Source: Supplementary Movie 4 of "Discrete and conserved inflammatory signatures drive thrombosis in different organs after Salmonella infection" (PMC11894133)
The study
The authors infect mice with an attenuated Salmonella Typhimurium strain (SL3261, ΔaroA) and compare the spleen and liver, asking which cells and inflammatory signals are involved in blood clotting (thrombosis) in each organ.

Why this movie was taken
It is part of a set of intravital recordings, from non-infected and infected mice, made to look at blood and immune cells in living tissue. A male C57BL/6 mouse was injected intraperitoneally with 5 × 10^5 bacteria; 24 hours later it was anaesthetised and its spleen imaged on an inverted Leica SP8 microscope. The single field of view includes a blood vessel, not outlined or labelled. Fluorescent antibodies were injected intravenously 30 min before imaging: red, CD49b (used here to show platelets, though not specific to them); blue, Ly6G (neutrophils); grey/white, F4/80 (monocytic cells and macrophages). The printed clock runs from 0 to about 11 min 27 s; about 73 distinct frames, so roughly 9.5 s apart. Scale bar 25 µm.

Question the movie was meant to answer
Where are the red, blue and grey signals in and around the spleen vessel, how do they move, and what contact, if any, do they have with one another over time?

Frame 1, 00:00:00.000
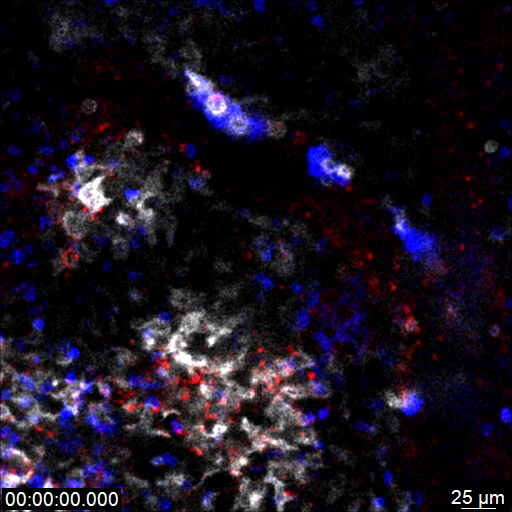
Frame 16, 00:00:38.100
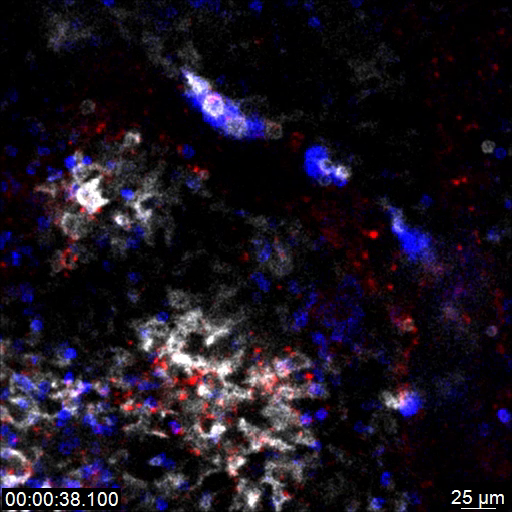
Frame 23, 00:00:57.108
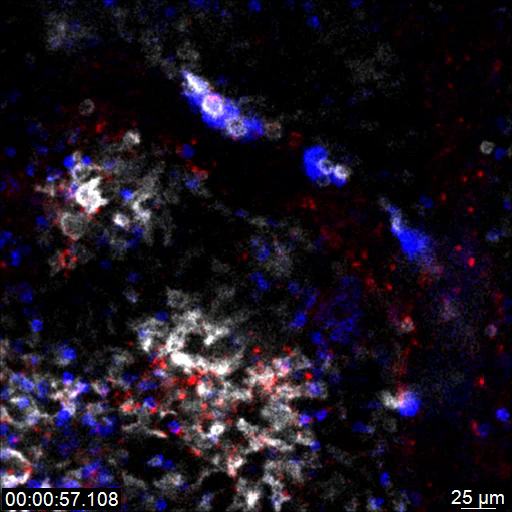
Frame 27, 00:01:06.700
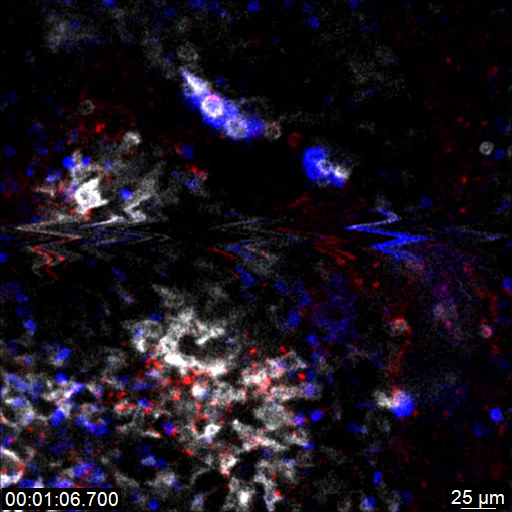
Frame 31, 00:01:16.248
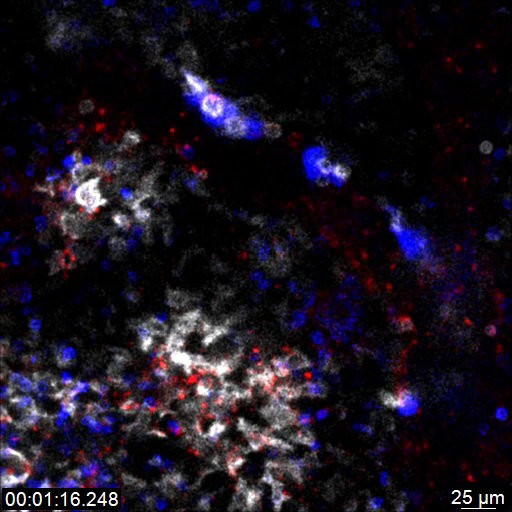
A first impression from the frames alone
Large Ly6G+ masses lack clear neutrophil outlines. Single Ly6G+ cells elsewhere are resolved as rounds or rings, whereas the masses are mostly continuous Ly6G signal even though F4/80+ rings on them are sharp. This may mean tightly packed neutrophils, neutrophil debris, NET-bound Ly6G, or Ly6G taken up by F4/80+ cells. Their material state decides whether they are living cell clusters.

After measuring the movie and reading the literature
Are the neutrophil clumps made of whole cells?
In an infected mouse spleen, three large clumps carrying a neutrophil marker look smooth rather than made of separate cells, but the display is partly overexposed and one of the three shows a cell-like hollow, so the movie cannot tell packed cells from debris.

The test that would decide this cannot be run: the movie has no nuclear, DNA, elastase or isotype label and no z-stack. My ring test also failed its own control, finding a dark centre in only 14 of 72 frames of a known isolated neutrophil. Failure to see cells in a mass is therefore weak evidence.

What is seen: three Ly6G-bright masses persist for 11 min in what is probably a splenic vessel 24 h after Salmonella infection. In all three, 8-18% of pixels are clipped at first, and grey is overlaid on blue. Two of three remain smooth in unclipped pixels (texture 0.12-0.19, against 0.25-0.28 in cell-rich areas). One of three, the middle mass, has one ring-like hollow, in 7/7 early and 9/10 mid frames and, slightly shifted, 8/9 late frames; noise alone gave none in 6 runs. The grey overlay helps close this ring early, and a second dark spot that I had counted as a cell is not ring-like in any late frame (0/9), so I withdraw it.

The first reader's comparison is uneven. Bright Ly6G+ objects crossing the field, of single-cell size, look solid as well; the dim isolated cell has only a shallow centre. Simulated packed neutrophils span texture 0.12-0.47, so smoothness excludes neither packed cells nor debris. The right-hand mass is also blurred at its edges. The masses dim about as much as ordinary Ly6G areas, giving no sign of release or uptake.

Of two other infected 24 h spleen movies, one clearly has such masses. The other has continuous regions as large, but they look like crowded cells. One non-infected spleen has a single region of about 150 µm2, the other none by eye. In the one 6 h movie clusters mostly resolve into cells, on different imaging settings.

The paper shows these masses as aggregates in Fig 2E. Its Supplementary Fig 7B shows spread Ly6G and citrullinated histone in a fixed day-1 thrombus; Supplementary Fig 4 shows Ly6G mostly at a thrombus edge. NETs are proposed; DNAse did not consistently reduce thrombosis. I found no passage on missing outlines. The nearest outside work is NETs in infected liver vessels (PMC4389265).

Inference: packed neutrophils with hidden outlines, about 50%; an extracellular Ly6G component, about 35%. Little is left as new. Unclipped raw data with a nuclear dye would decide.

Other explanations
1. Extracellular Ly6G (debris, shed membrane or NET-bound) filling the aggregate around surviving cells, perhaps mixed with whole neutrophils: about 35%. For: smooth unclipped M1 and M3 (2 of 3); CitH3 patches and spread Ly6G in a fixed day-1 thrombus. Against: hollow in M2; no release or spread in 11 min; no marker in the movie.
2. Ly6G taken up by F4/80+ cells: about 5%. For: the signals lie together. Against: blue-only signal is reduced in the brightest F4/80 rings; much of M2 and M3 has little F4/80. The reduction is partly built in, because clipped blue minus green falls where grey is bright.
3. Antibody trapped in clot or aggregated by anti-Ly6G: about 5%. No isotype control. Non-infected spleens lack such masses, but also lack thrombi.
4. Pure focus or display artefact: about 5%. M3's edges are blurred (6-18 µm), but M2's are as narrow as a single cell's, and M1 and M3 stay smooth unclipped.

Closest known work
Nearest: PMC11894133 (source, opened): same masses, called aggregates; NETs proposed from CitH3 in fixed thrombi. Left as new: only the remark that some masses look continuous in vivo, which is not shown to be biological.
PMC4389265 (opened at passages): NETs in liver vessels during MRSA infection, with extracellular DNA, histone and elastase; Ly6G+ neutrophils stayed Sytox-negative. Same: intravital Ly6G and F4/80, infected vessels. Differs: organ, bacterium, and it has the markers missing here.
PMC8089477 (opened at passages): neutrophil clusters in lung microvessels and spleen marginal zone after heat-inactivated E. coli. Differs: within an hour; splenic clusters are parenchymal.
PMC13059751 (opened at passages): spleen intravital Ly6G and F4/80 with Salmonella; passages read concern bacterial capture.
PMC10897202 and PMC7806483 (search abstracts only): vesicles with NETs in liver vessels; neutrophil trails and microvesicles, a possible source of cell-free Ly6G.

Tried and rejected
Three versions of the ring test all failed to recover the isolated neutrophil, so their negatives are discarded. The last used a ring (3.3-6.2 px) reaching the edge of that cell, which may explain its failure. Claim of two outlines in M2: withdrawn, second spot ring-like in 0/9 frames. Radial profile at (320,157) is shallow and nearly flat in the k16 window. Packing simulation: one setting seemed to fit packed cells, varying the blur showed it cannot decide. Area mask as a repeat test: not specific, since crowded cells in Movie 3 pass. Dimming as loss or uptake: rejected, ordinary areas dim similarly. Drift at most about 3 px, corrected; torn frame at 01:06.7 left out of texture measures.

